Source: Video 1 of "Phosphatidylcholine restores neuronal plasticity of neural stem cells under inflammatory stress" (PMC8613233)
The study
The authors grow neural stem cells from the cortex of embryonic day 13 C57BL/6 mice, let them differentiate in culture, and test how an inflammatory medium and the phospholipid phosphatidylcholine (PtdCho) affect the resulting neurons.

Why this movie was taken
It is a live test of depolarization-dependent calcium influx. Cells were loaded with Fluo-3/AM, a dye that is brighter when intracellular free calcium is higher, and depolarized with 100 mM KCl. Three labelled panels, side by side: Control; 20% AM (20% v/v medium from LPS-activated RAW 264.7 macrophages); 20% AM + PtdCho (the same medium plus egg PtdCho liposomes, 50 µM in the study). Colour is intensity in false colour, apparently dark blue/purple for low and orange/yellow for high; no colour key is given. Confocal microscopy; the methods state one reading every 0.25 s for 12 s. No clock, scale bar or mark of KCl addition is seen in the supplied frames. Cultures were 3 or 7 days old; which is shown is not stated.

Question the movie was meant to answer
Does the Fluo-3 signal change over time in the cell in each panel, and if so when, where and by how much?

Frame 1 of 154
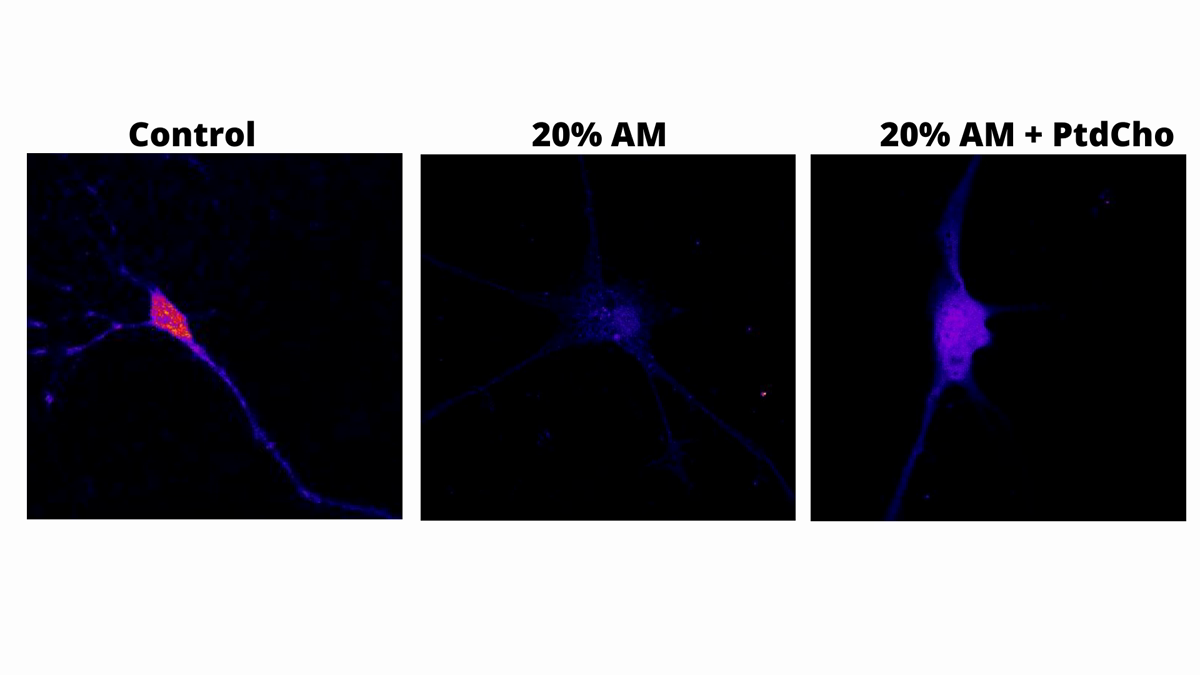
Each panel holds one cell differentiated from cortical neural stem cells, and the experiment asks whether it has the membrane machinery of a working neuron. At rest, a neuron keeps cytosolic calcium near 100 nM by pumping it out of the cell and into the ER. Raising external potassium to 100 mM collapses the potassium gradient and depolarizes the membrane; if voltage-gated calcium channels are present, calcium enters within a fraction of a second and Fluo-3 brightens. An immature or inflammation-damaged cell with few such channels should respond weakly.

The Control cell already looks neuronal, with a compact, angular soma, one long, unbranched process that is probably the axon, and finer branched neurites on the opposite side. Its soma gives the strongest Fluo-3 signal and its neurites a much weaker one, partly because they hold less dye-filled cytoplasm. The 20% AM cell is dim throughout, with thin processes radiating from its soma, while the 20% AM + PtdCho cell is intermediate, with thick processes at opposite poles.

These starting differences do not establish different resting calcium, because Fluo-3 is not ratiometric and dye loading or cell thickness could produce them. Nor does this frame show whether KCl has arrived, so each cell's change from its own starting level is the useful measure.

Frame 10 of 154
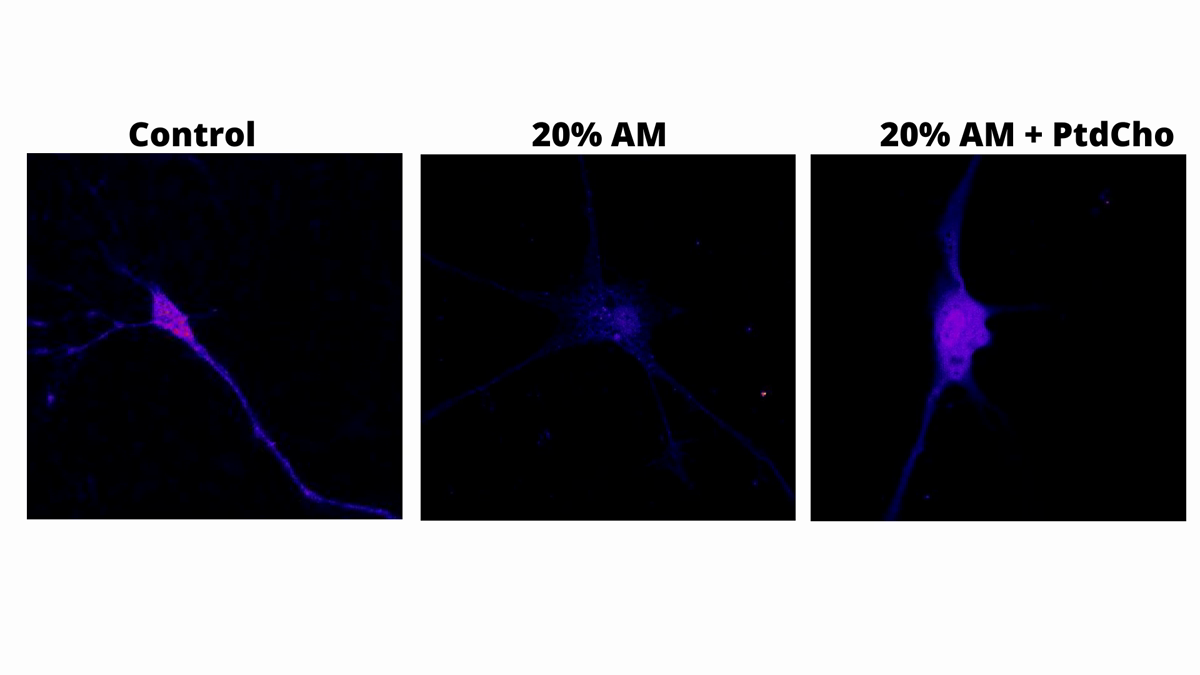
The Control cell's soma loses about 40% of its Fluo-3 signal before any rise is seen, the opposite of what calcium entry through voltage-gated channels would produce. The fall comes in two equal drops because each recorded image stays on screen for four or five frames, so the steps say nothing about how calcium itself moves.

The rest of the cell does not follow the soma. The fine neurites opposite fade by about a quarter, while the distal part of the long process brightens by about a third. Calcium clearance or bleaching should not brighten one process while the soma dims. A focal plane sinking from the soma toward the part of the long process that lies on the substrate would do both, and is the likelier cause. Some real clearance of raised somatic calcium, through pumps, sodium-calcium exchange and ER uptake, could be superimposed.

The 20% AM and 20% AM + PtdCho cells hold steady. No cell yet shows a depolarization response, and the Control cell's moving baseline means the starting level chosen will affect how large any later rise appears.

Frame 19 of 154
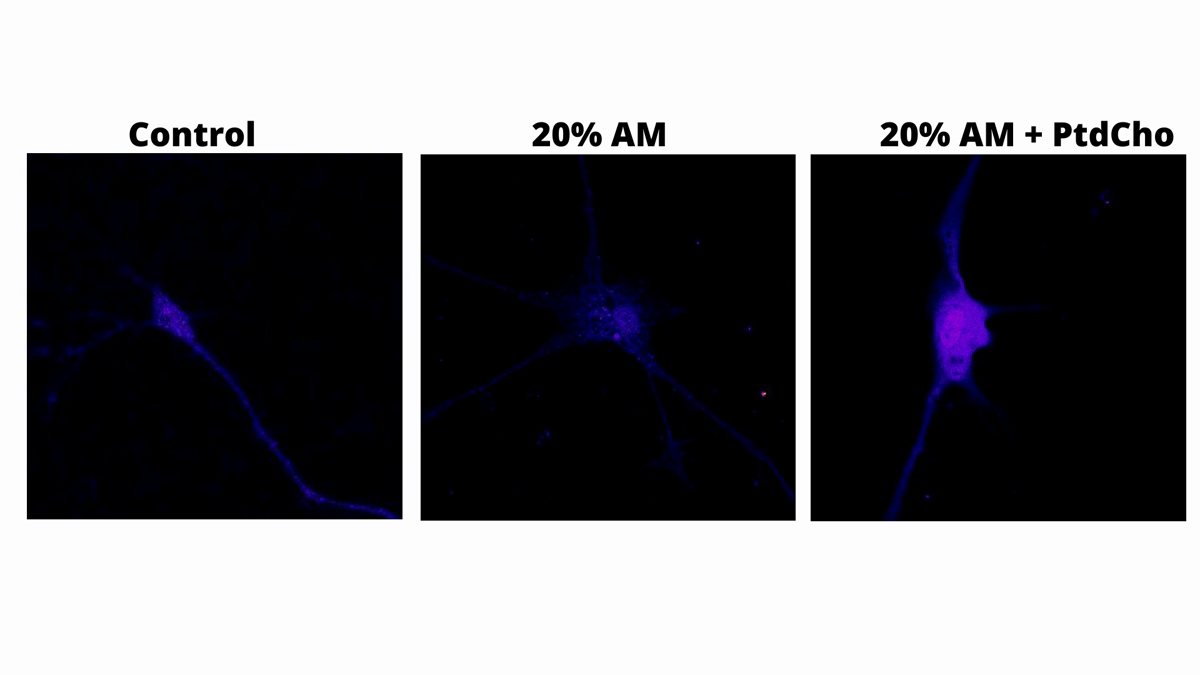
The Control cell loses Fluo-3 signal again, and this time throughout the cell. After one nearly unchanged image, its soma falls by about half, its fine neurites by almost two-thirds and the distal long process by about a third, all within a single reading. The distal process loses least, although thin processes, with more membrane per volume, usually clear calcium faster than a soma. The fine neurites blur and the whole cell has shifted sideways slightly since the start, so the dish or focal plane is moving, perhaps because fluid is being added. Falling calcium cannot be excluded, but there is still no sign of depolarization-driven entry here.

The 20% AM + PtdCho cell stays flat, in its soma and processes alike, and the 20% AM cell does too. Their steadiness makes them better baselines than the Control cell: whatever is disturbing the Control cell is not a general fading of the dye.

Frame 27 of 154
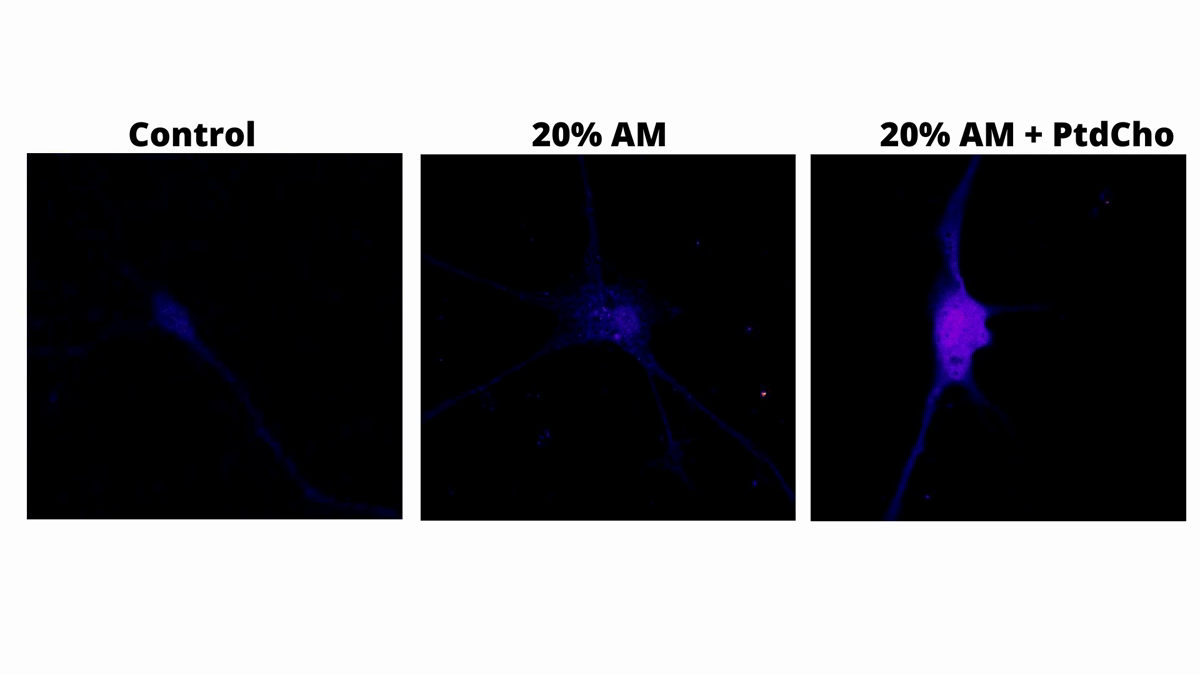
The Control cell loses most of its remaining Fluo-3 signal after a brief partial recovery. Its soma regains about a fifth and its fine neurites about half in one reading, then everything falls together, leaving the soma at roughly an eighth of its opening level. The fine neurites nearly vanish, and the long process becomes dimmer, wider and less sharply bounded. A fall in calcium could lower Fluo-3 everywhere but would not soften the cell's edges, and a short rebound shared by all compartments fits a wavering focal plane. Fluid arriving with the KCl could cause that, but this is a guess. Some real calcium clearance may be hidden beneath it, so this dim level is a poor measure of resting calcium.

The 20% AM + PtdCho cell and the 20% AM cell are unchanged in brightness, position and sharpness, so the disturbance is confined to the Control recording. No cell shows a clear depolarization response yet.

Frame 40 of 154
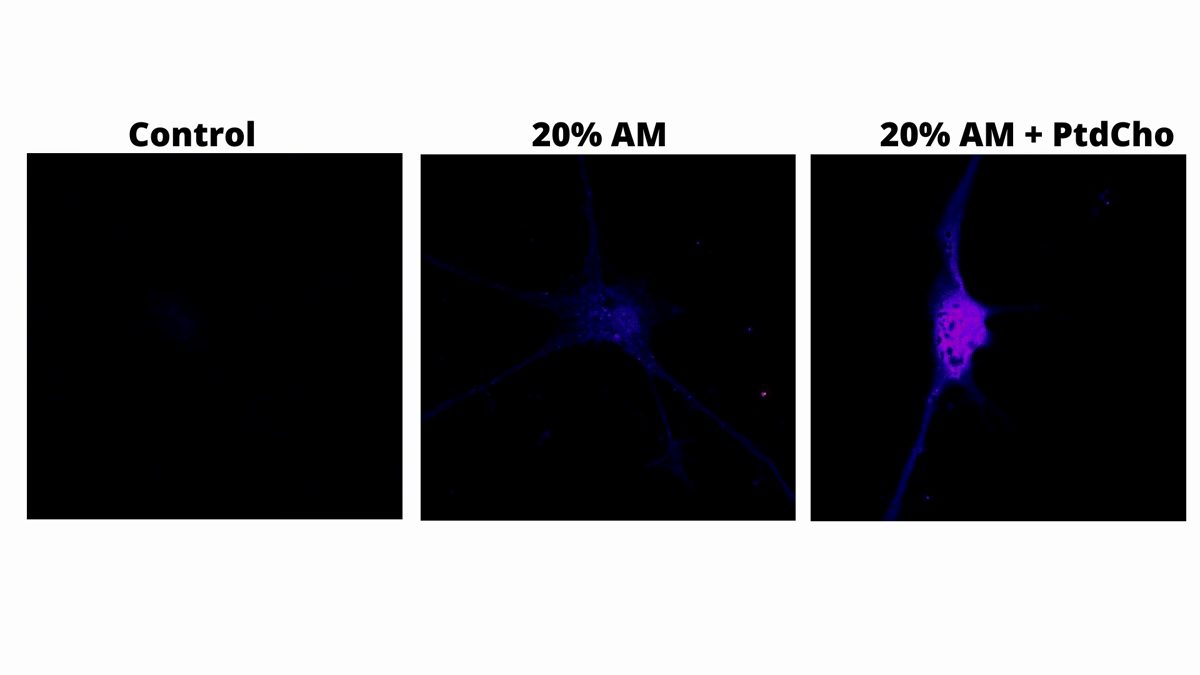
The Control cell fades to about 2% of its opening somatic Fluo-3 signal, leaving only a faint, blurred soma. Its long process disappears before the soma does. That order fits the focal plane leaving the cell, because a thin process loses its signal with defocus sooner than a bulky soma. Near-darkness here cannot be read as very low calcium.

The two AM cells stay flat and then both change in the same reading. In the 20% AM + PtdCho soma, many rounded dark gaps appear at once, with a few in the upper process, and the cytoplasm between them brightens by nearly a fifth. The gaps are probably dye-excluding vacuoles or lipid droplets; a paler patch was already visible low in the soma, so at least one was there before. The cell has not moved and its processes keep their outlines, so a slight change of optical section, sudden swelling of vacuoles, or a first entry of calcium that raises contrast are all possible.

The 20% AM cell dims instead. A rounded body, probably its nucleus, loses about a fifth of its signal but stays visible, and the cytoplasm loses about a tenth. Debris nearby fades too, so this is not purely a fall in calcium. The shared timing suggests a common trigger such as KCl arriving, if the two recordings share a clock.

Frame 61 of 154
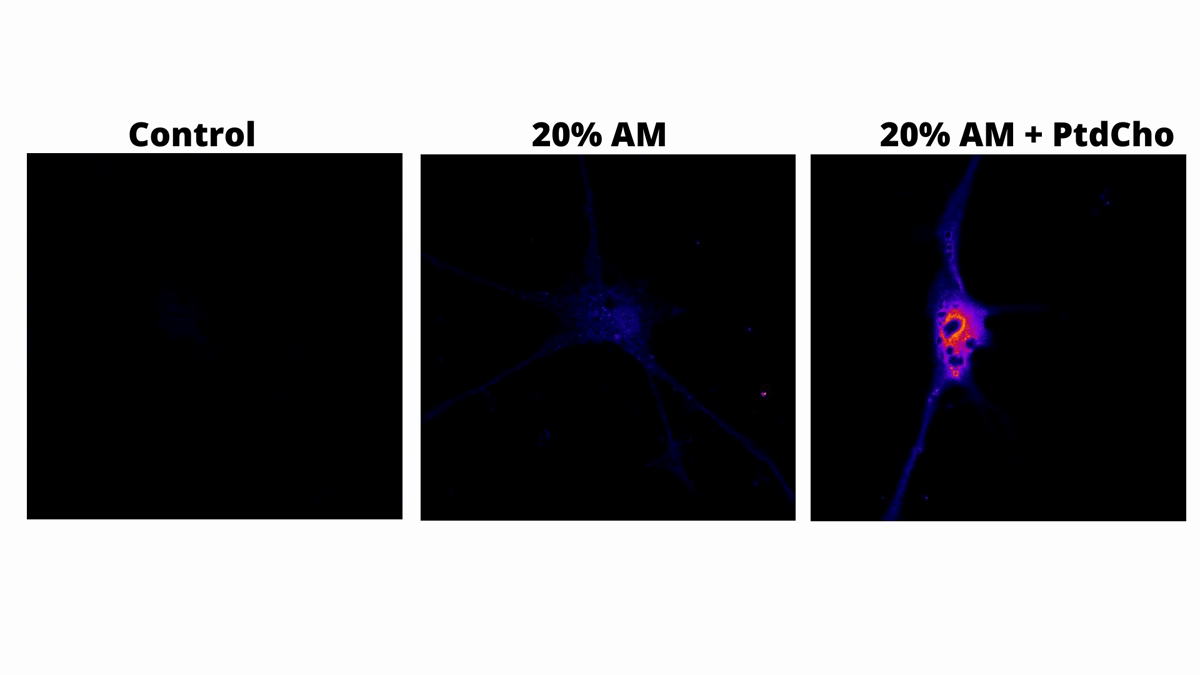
The 20% AM + PtdCho cell now shows the movie's first large, sustained Fluo-3 rise. The cytoplasm around its dark gaps jumps by about two-thirds in one reading, to roughly twice its opening level, and then keeps climbing slowly by another 14%. It is strongest in a ring around a dark oval and in a patch near the lower process. A rapid rise that is then sustained would fit calcium entering during maintained depolarization, perhaps with added release from perinuclear ER. The processes gain far less: about a fifth in the lower one and a twentieth in the upper. In hippocampal neurons, too, high-potassium signals are smaller in dendrites than in the soma (PMC9795003), so this difference does not rule out calcium entry.

The dark oval argues for caution. It opens in the same reading as the jump, and its interior falls to less than half its earlier brightness, which a calcium rise in that space cannot do. A new optical section or a swelling vacuole must contribute. The 20% AM cell's probable nucleus takes up dye well, so the oval is less likely to be a nucleus than a vacuole.

The 20% AM cell dims by another tenth and levels off. The Control cell is too dim and out of focus to count as a non-responder.

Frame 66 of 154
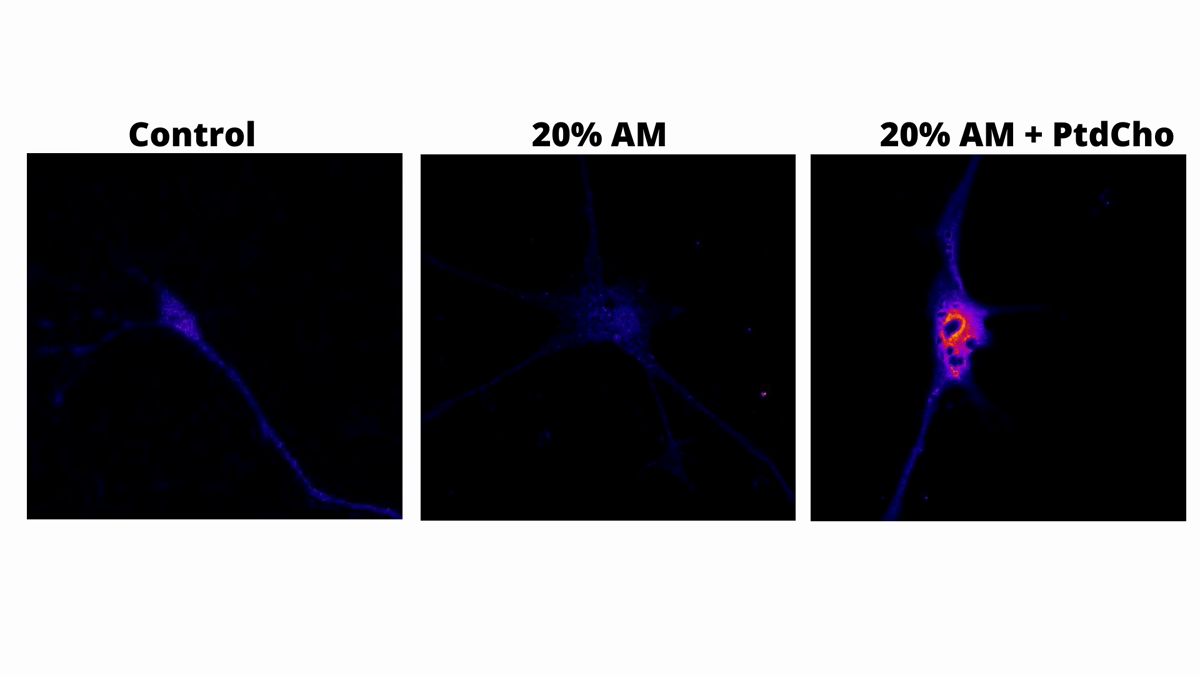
The Control cell regains Fluo-3 signal from near-darkness along its whole length in one reading. Its soma, long process and some fine neurites are all visible again, with the soma brightest. Rapid calcium entry through voltage-gated channels could produce so widespread a gain, but the details point to returning focus. The cell regains sharp edges, which calcium cannot restore to a blurred cell. It also looks much as it did around frames 19–23, as it was fading: soma, distal process and fine neurites all come back to about the same brightness and sharpness as then. With focus matched in this way there is no evidence of raised calcium in any compartment.

The cell also settles at a slightly different position in the field from where it began, and stops drifting, as if a mechanical disturbance has ended.

The 20% AM + PtdCho cell holds its raised somatic signal with the same internal pattern, and its processes stay dim. The 20% AM cell is almost unchanged at its lowered level.

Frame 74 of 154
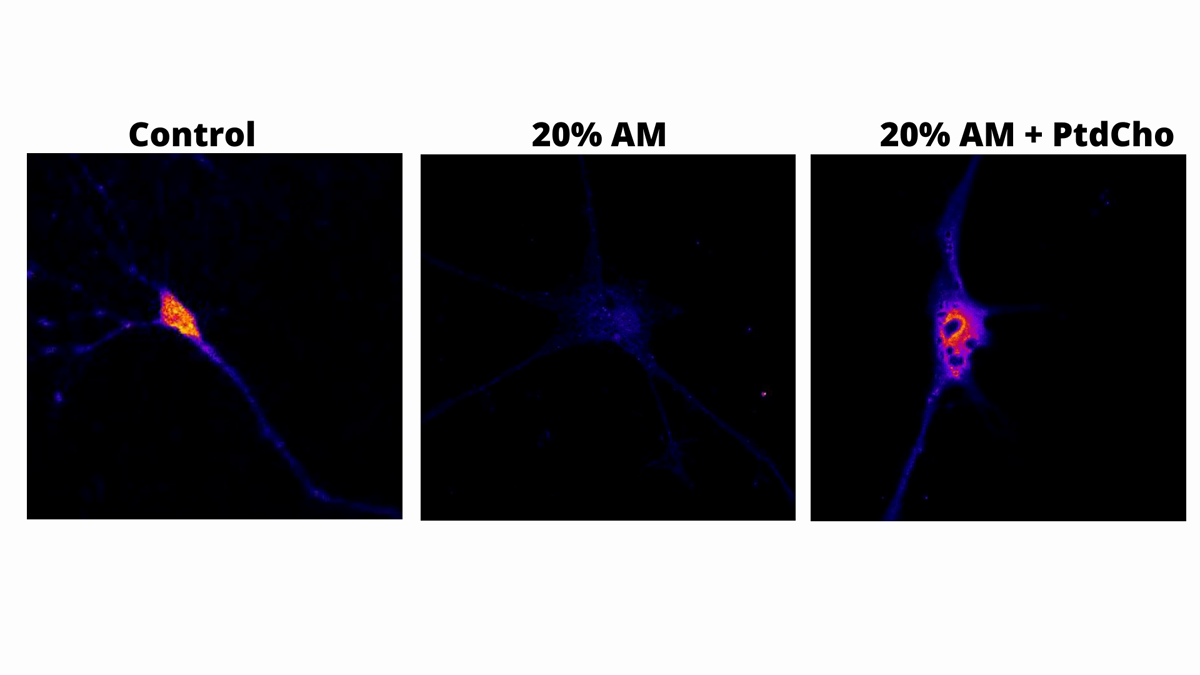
The Control cell's soma jumps to about 4.6 times its previous Fluo-3 signal in a single reading, the largest change in this panel. Calcium entry through voltage-gated channels, possibly amplified by ER release, could be that fast. However, the cell does not brighten as a whole. The proximal long process roughly doubles and the beaded neurites opposite gain about 2.6-fold, while the distal long process loses a third of its signal and becomes wider and blurred. Depolarization reaches the whole membrane and would not blur one branch, so the focal plane has probably risen from the distal process to the soma and the neurites opposite.

The soma is also nearly 40% brighter than in the opening frame. That extra may be calcium, but the distal process is now dimmer and softer than it was then, so the plane is not the same and the comparison is not clean. This is a candidate depolarization response whose true size the movie cannot give here.

The 20% AM + PtdCho cell's somatic signal keeps creeping up, by 1–2%, with no sign of decay. The 20% AM cell shows no clear rise.

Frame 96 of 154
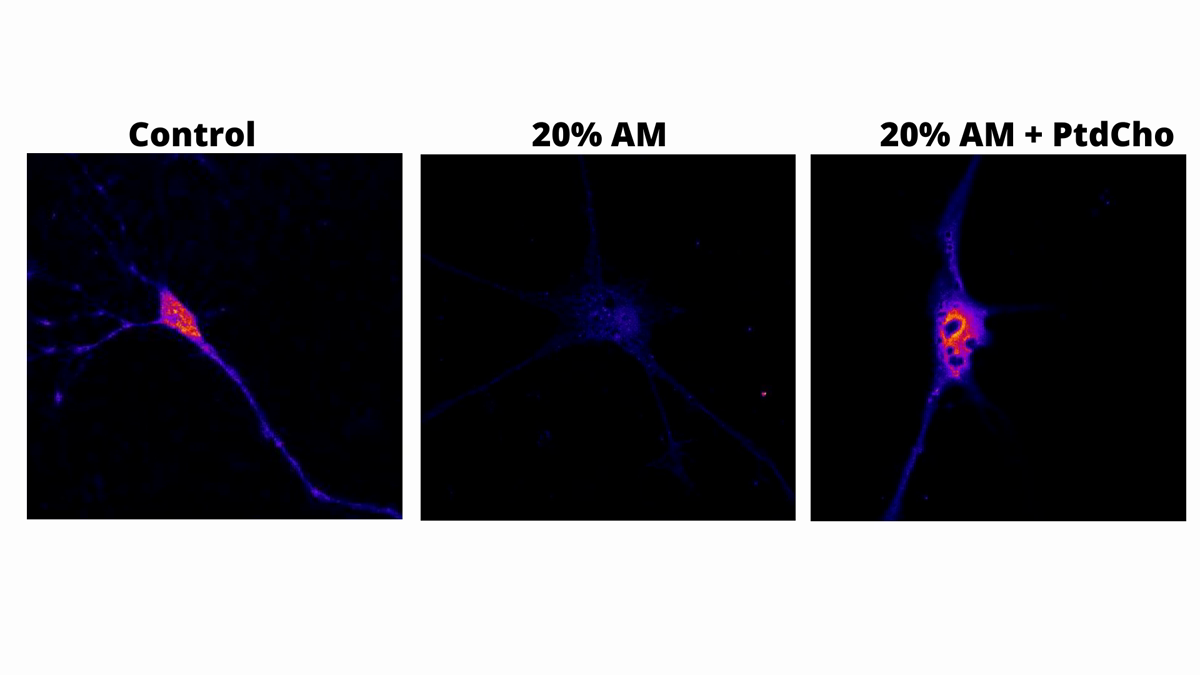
The Control cell's soma stays near its maximum for three readings and then loses about a quarter of its Fluo-3 signal, while the distal part of its long process more than doubles. The processes sharpen at the same time, so the focal plane is sinking from the soma toward them, which would dim the soma without any calcium being cleared. Channel inactivation with removal by pumps, sodium-calcium exchange and mitochondria could add to the fall.

One moment allows a fairer comparison. Around frame 87 the neurites have the same brightness and sharpness as in the opening frame, so the plane is about the same. The soma is then about 22% brighter than at the start, while the neurites show no gain. A modest somatic calcium rise is therefore the most that this cell supports, far less than the jump from near-darkness suggested, and a small difference in plane could still account for part of it.

The 20% AM + PtdCho cell keeps rising slowly, by about 4% in its perinuclear cytoplasm and its processes, with no decay. The 20% AM cell's probable nucleus has begun to recover, gaining about a tenth.

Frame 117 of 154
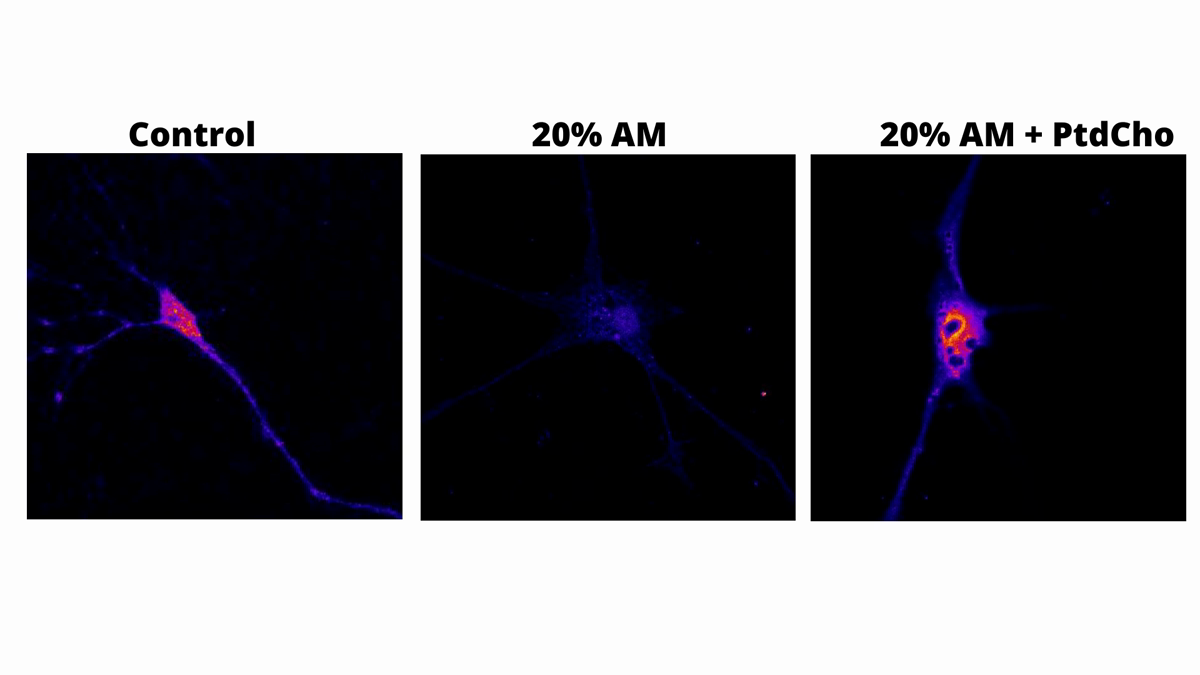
The 20% AM cell now shows a slow Fluo-3 rise, its first. Its probable nucleus gains about a fifth over the interval and passes its opening level, the surrounding cytoplasm gains nearly as much, and the processes gain a little. The cell stays in place and equally sharp, and nearby debris does not brighten in step, so a calcium rise fits better than a change of focus or gain. It is gradual, spread over several readings, unlike the jump expected when many voltage-gated channels open at once. In hippocampal neurons, depolarization signals appear last and rise most slowly in the nucleus (PMC9795003), but there the lag is under a second. Slow entry or release from stores could explain this cell.

The Control cell's soma drops by a fifth in the first reading and then stops falling, even recovering slightly. Its neurites stay bright and sharp. The first drop may still be partly the end of the focal movement; the level that follows is about 10% above that in frame 6, when the neurites looked most like this. A small remaining calcium elevation is possible.

The 20% AM + PtdCho cell's perinuclear signal climbs a further 3%, with no decay.

